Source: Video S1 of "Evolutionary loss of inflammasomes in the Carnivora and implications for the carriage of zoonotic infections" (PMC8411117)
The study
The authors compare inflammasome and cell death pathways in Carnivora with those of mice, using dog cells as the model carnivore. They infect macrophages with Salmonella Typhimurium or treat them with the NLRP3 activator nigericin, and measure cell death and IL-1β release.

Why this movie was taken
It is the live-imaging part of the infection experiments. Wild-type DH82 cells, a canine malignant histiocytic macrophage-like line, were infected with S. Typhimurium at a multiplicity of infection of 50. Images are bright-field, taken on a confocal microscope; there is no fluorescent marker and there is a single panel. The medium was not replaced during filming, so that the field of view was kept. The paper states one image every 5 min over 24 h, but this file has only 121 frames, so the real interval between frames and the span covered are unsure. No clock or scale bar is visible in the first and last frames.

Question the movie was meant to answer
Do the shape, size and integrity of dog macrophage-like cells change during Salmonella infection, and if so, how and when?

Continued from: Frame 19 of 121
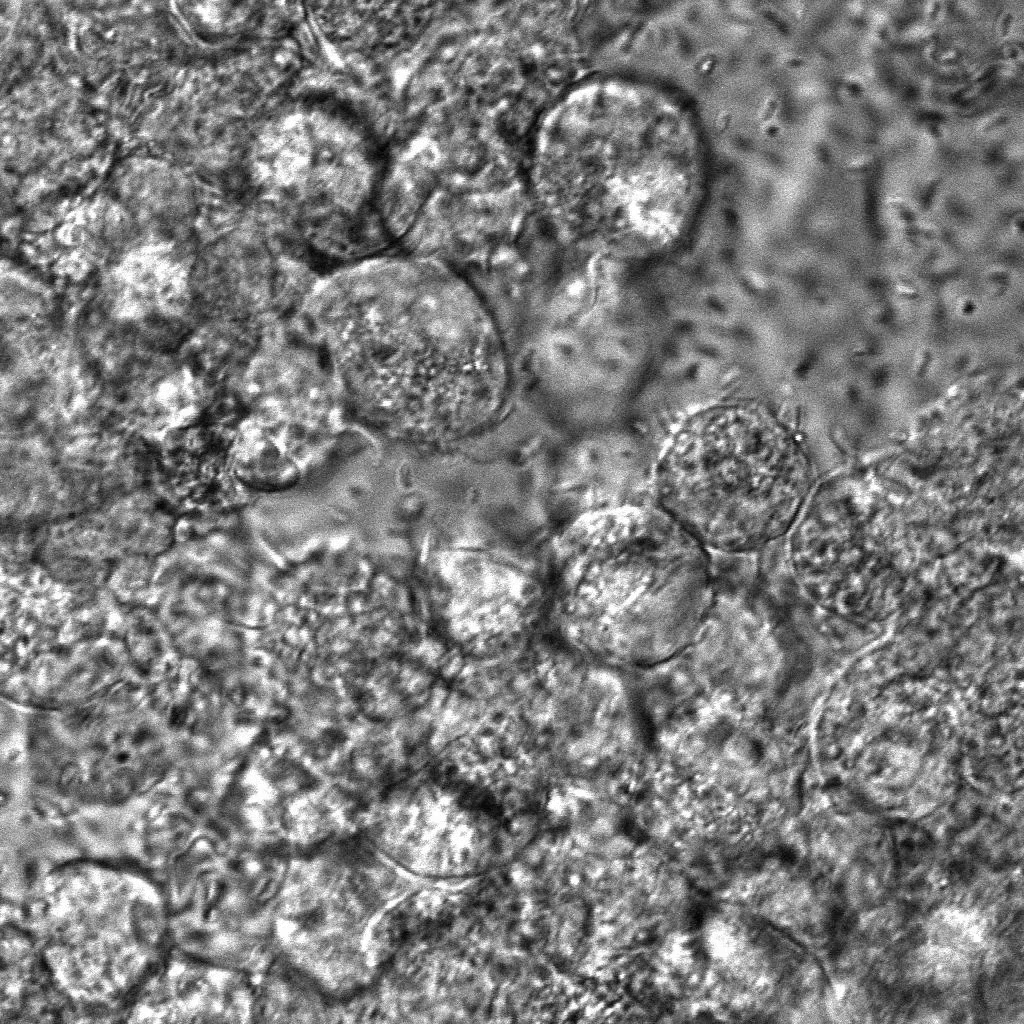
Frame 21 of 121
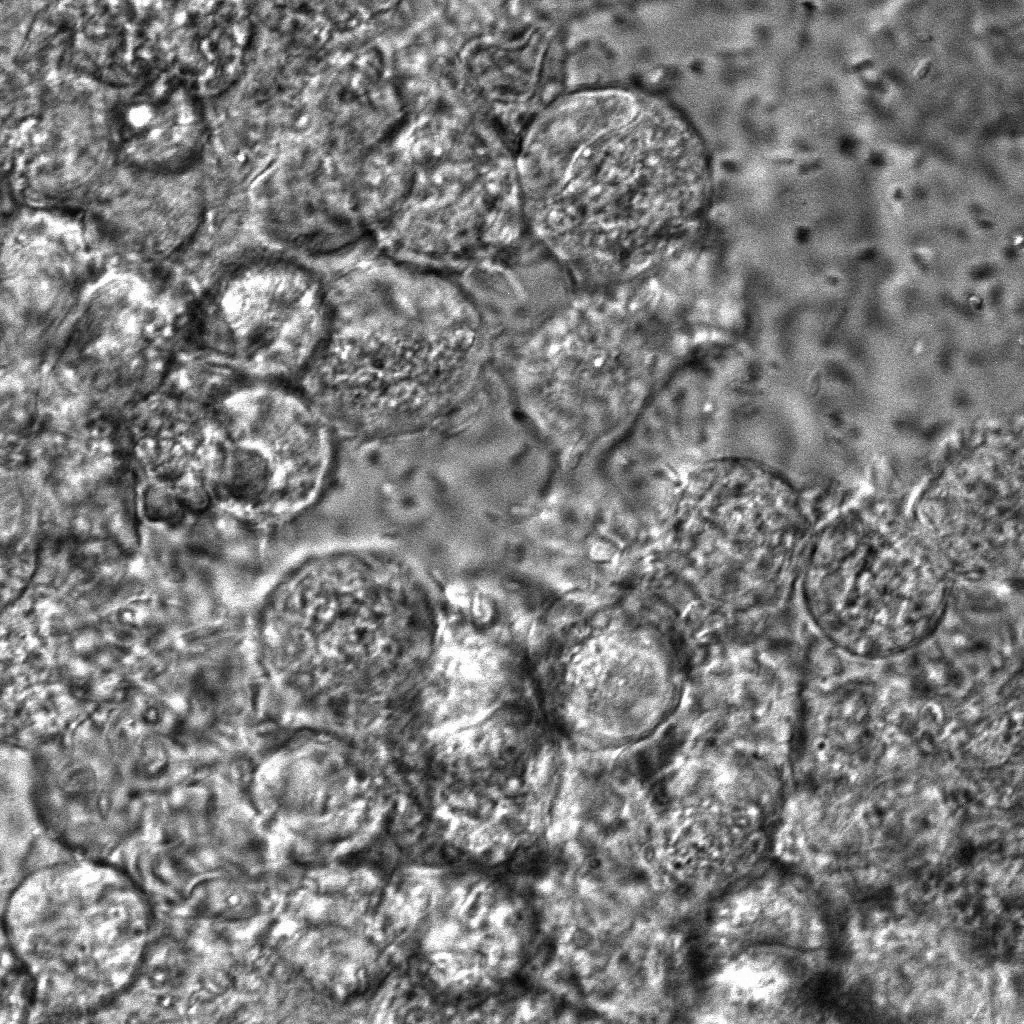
The macrophages keep rounding and moving past one another, and I see no clear burst. The small cell I called swelling does not keep growing: over two intervals it shifts away from the gap and ends about as wide as before or slightly smaller, with a continuous border around a pale, finely granular centre. Its earlier enlargement therefore probably owed more to optical section or rolling than to sustained water entry.

The large cell beside the open medium does widen, by about a tenth spread over the two intervals. A smooth crescent, perhaps nucleus or vacuole, now lies beside its evenly granular cytoplasm. Mild swelling or flattening would fit, though its sharper focus also matters.

Below it, a pale neighbour comes into view with a tapered end toward the gap, probably an adhesive tether or retracting process. The dense granule clump persists, now with small rounded lobes resembling blebs or cell fragments, which strengthens the case for a dying or dead cell there. The rounded cell touching it contains a dark inclusion, possibly engulfed debris.

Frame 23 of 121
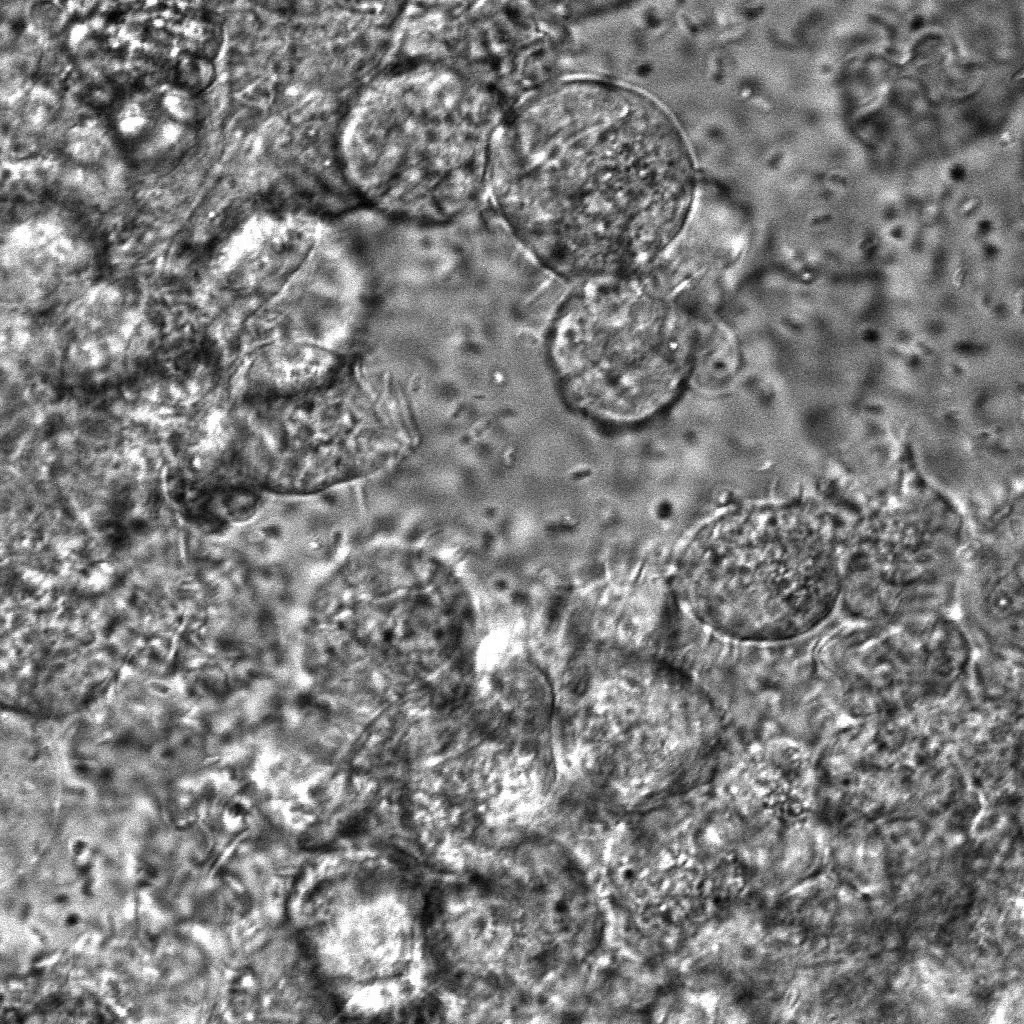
The macrophages are pulling apart and changing shape, and some are clearly still alive enough to do so. Below the large cell beside the open medium, the tapered neighbour becomes oval and then nearly spherical over two intervals, so its point was probably a tether that released as cortical actomyosin rounded the cell. A small clear sphere holding a dark granule now sits against it, perhaps a bleb or released vesicle. The large cell widens only slightly further and keeps its border, so rapid lysis is not under way there.

Cells above and to the left draw back, merging the central gap with the open medium. The rounded cell touching the granule clump appears to become a pointed one edged with fine parallel filaments, which could be retraction fibres, membrane folds or adherent bacteria. Reshaping like this argues against it having been lysed.

A ragged, lobed body comes into view in the medium, possibly a detached dying cell, but its death was not seen. Salmonella rods remain plentiful.

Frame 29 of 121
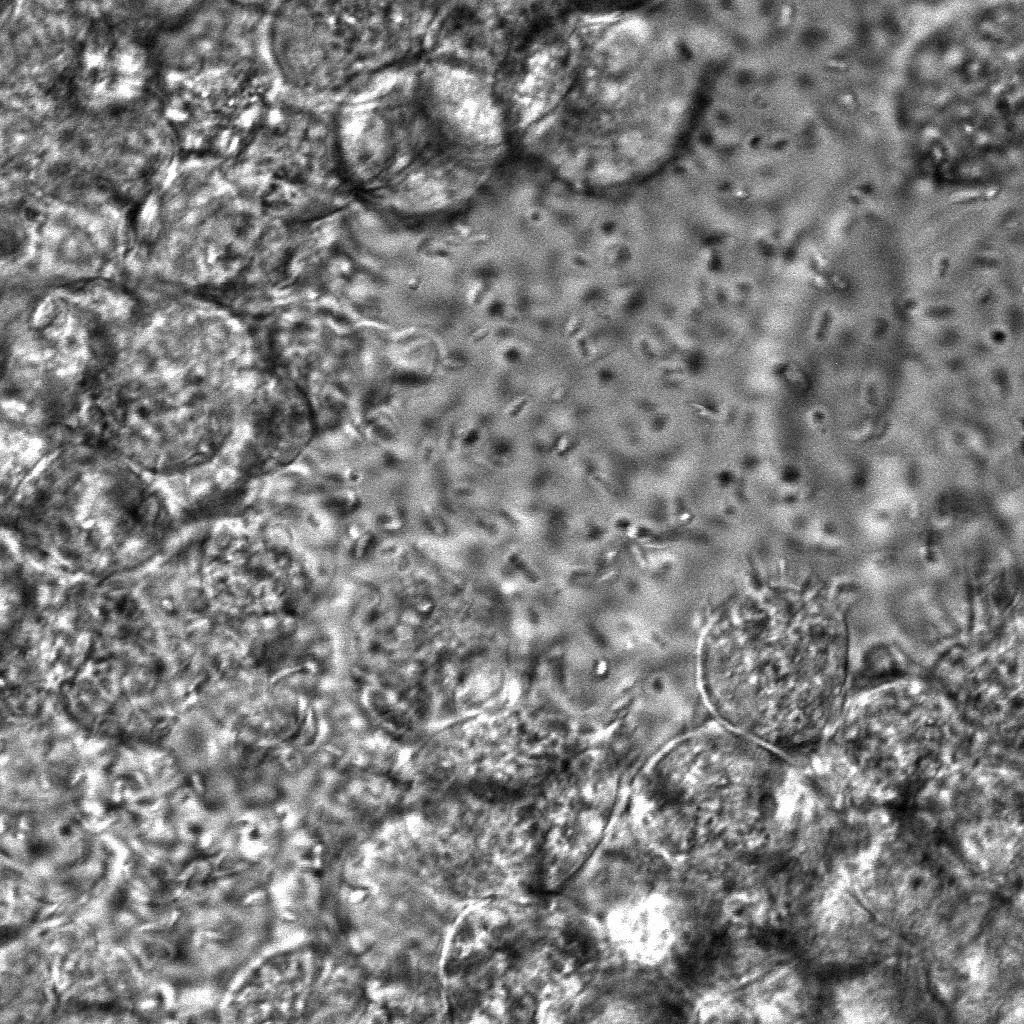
Most of these macrophages are crowding together and staying whole while the bacteria-filled medium around them widens. More Salmonella come into view as cells withdraw into clusters, but the rods are no denser for a given area by the end than at the start, so the larger gap explains the increase here better than bacterial growth. The compact granular cell at the lower border of the gap carries a fringe of short projections on its exposed side, probably attached bacteria or filopodia, yet keeps a continuous border.

The best candidate for lysis lies below the gap. A dense granular cell broadens over about two intervals behind a thin, smooth, taut-looking membrane, and then only part of that outline remains around the scattered granules. Water entry followed by rupture could explain this, but neighbours overlap it and could simply hide the rest of the edge, so rupture is not established.

The large cell beside the medium stays rounded and does not swell further; its small neighbour appears to slip beneath or above it. A bordered granular cell now sits near the earlier lobed body, so I should not have leaned towards calling that body dying.

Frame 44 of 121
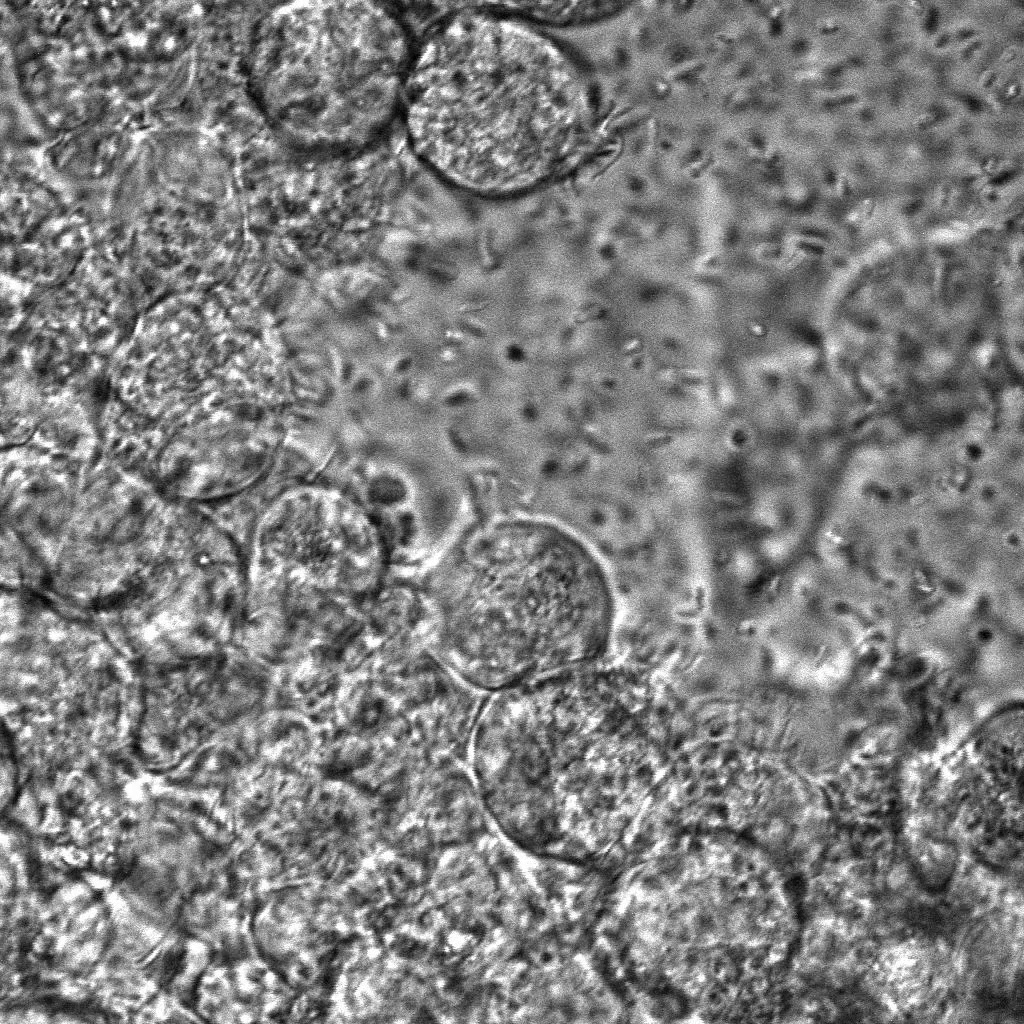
One macrophage dies in view while most of the others hold their volume. Right of the gap, a cell appears carrying several smooth, clear blebs, some nearly half its own width, which rearrange over three frames. In the next frame only a loose, borderless patch of granules remains, and this later packs into a smaller clump. Large blebs followed by abrupt loss of outline fit apoptosis-like blebbing with secondary lysis better than simple ballooning, although drift prevents certain tracking. In mouse studies, wild-type macrophages look pyroptotic two hours after Salmonella infection, whereas gasdermin-D-deficient macrophage-like cells bleb and activate caspase-3 (PMC6505044); nothing here shows which caspase acts in this dog cell.

The rounded cell at the lower edge of the gap firms up its outline early, then keeps a continuous border and nearly constant width, with a short projection that may be a tether. The large cell beside the medium appears to return to the width it had before it broadened, so that change was reversible. By now 3.5 to 8.5 hours have passed, depending on the frame interval. Death is therefore proceeding cell by cell, which argues against rapid, population-wide pyroptosis.

Salmonella remain abundant; some paired or end-to-end rods are probably dividing, though no division was followed.

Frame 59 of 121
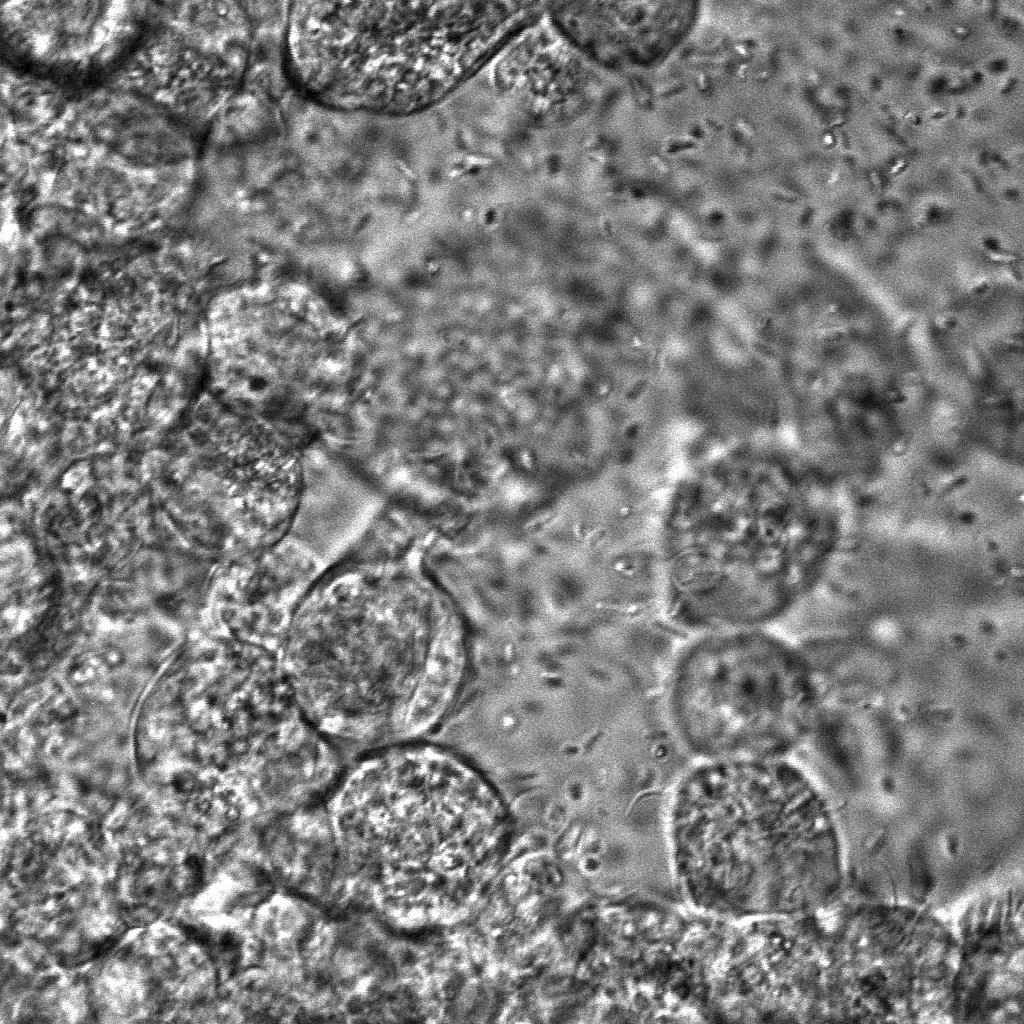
Many of these macrophages still hold their volume at roughly 5 to 12 hours, so death remains asynchronous if infection is driving it. The rounded cell at the gap's lower edge drifts but ends about as wide as it began, with a continuous border. Late in the interval, a smooth crescent appears along one side of its granular interior and is still there at the end. This could be a large vacuole, fluid beneath a lifted membrane or an overlapping neighbour, so it suggests internal reorganisation rather than rupture. The granular cell below it also persists.

A different fate is possible in the gap, where a granular body gradually comes into view, spanning well over one neighbour's diameter without a sharp border. A ballooned or lysed cell would fit, but so would a spread cell or a cluster outside focus, and defocus exaggerates its size.

Across the medium, an elongated body becomes two-lobed, compatible with division or two separating cells. Three bordered cells later stand in a column there, so detachment and rearrangement continue among abundant Salmonella.

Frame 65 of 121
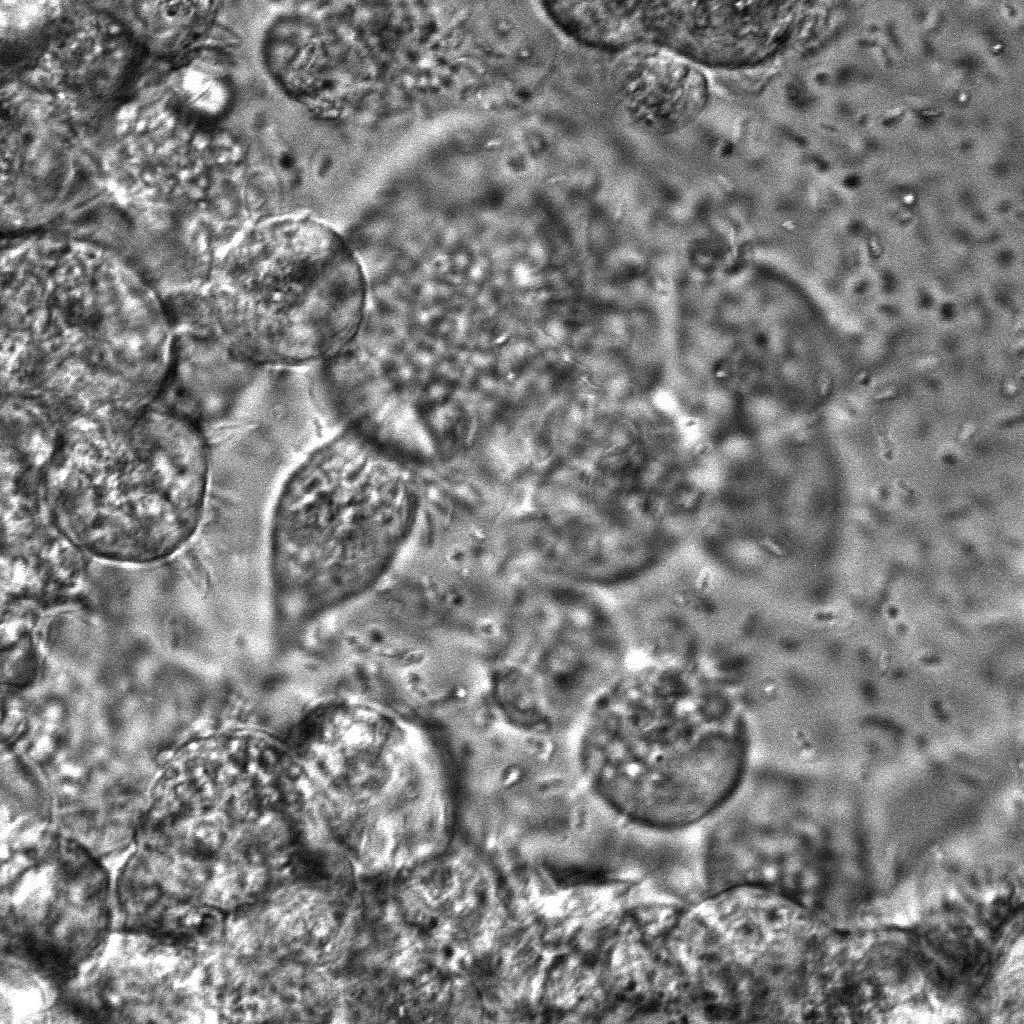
The macrophages are separating more than they are lysing. The rounded cell at the gap's lower edge resolves into two: an oval cell slides out from its upper side within two intervals, while the round one moves away at about its former width. The smooth crescent I took as possible internal reorganisation was therefore more likely an overlapping neighbour. The freed cell then becomes a teardrop with a tapering tail, probably an adhesion resisting retraction, so it is still changing shape with its border intact. Across the medium, the column breaks up and its lowest cell rounds from barrel to sphere, as expected when contacts release cortical tension.

The broad granular body now shows a smooth, faint outline about twice a neighbour's diameter, with granules gathered inside a clearer rim. That favours one ballooned or widely spread cell over loose debris, though a cell cluster remains possible. Faint, smooth domes beside it could be similar cells. Ballooning would fit leaky, lytic death, but no swelling was followed from an intact cell.

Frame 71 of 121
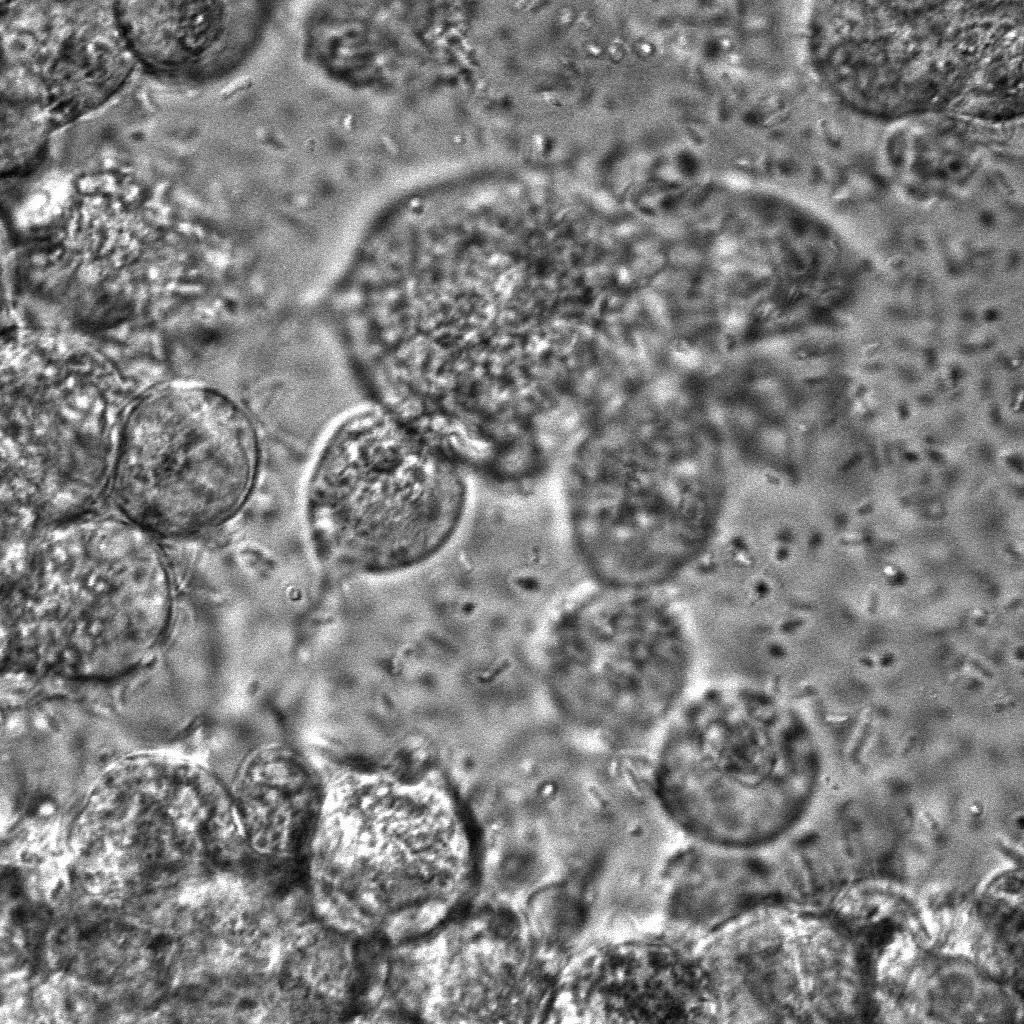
The macrophages are still pulling against attachments and keeping their shape, so the large central cell now looks less like a lytic balloon. Its border sharpens early, then it draws to a point toward the neighbouring cluster, with a folded lobe at its lower edge, and it does not widen further. A cell under local tension could do this, so I withdraw my leaning towards ballooning; a large, spread or multinucleate cell is at least as likely, though viability remains unproven. The faint domes beside it resolve into tapered and oval cells, so they were mostly out of focus.

The teardrop cell's body rounds up while its tail thins to a thread, fitting cortical contraction against a remaining adhesion. The vacuolated round cell below keeps its width.

Two other cells deserve watching. A bright cell in the lower cluster gains dense granularity and a scalloped upper edge, from retraction, early blebbing or focus. Near the upper cluster, a ragged granular mass still lacks a clear border, and rods crowd in a fringe along its edge, as if Salmonella were gathering on the remains of a lysed cell. Salmonella remain abundant.

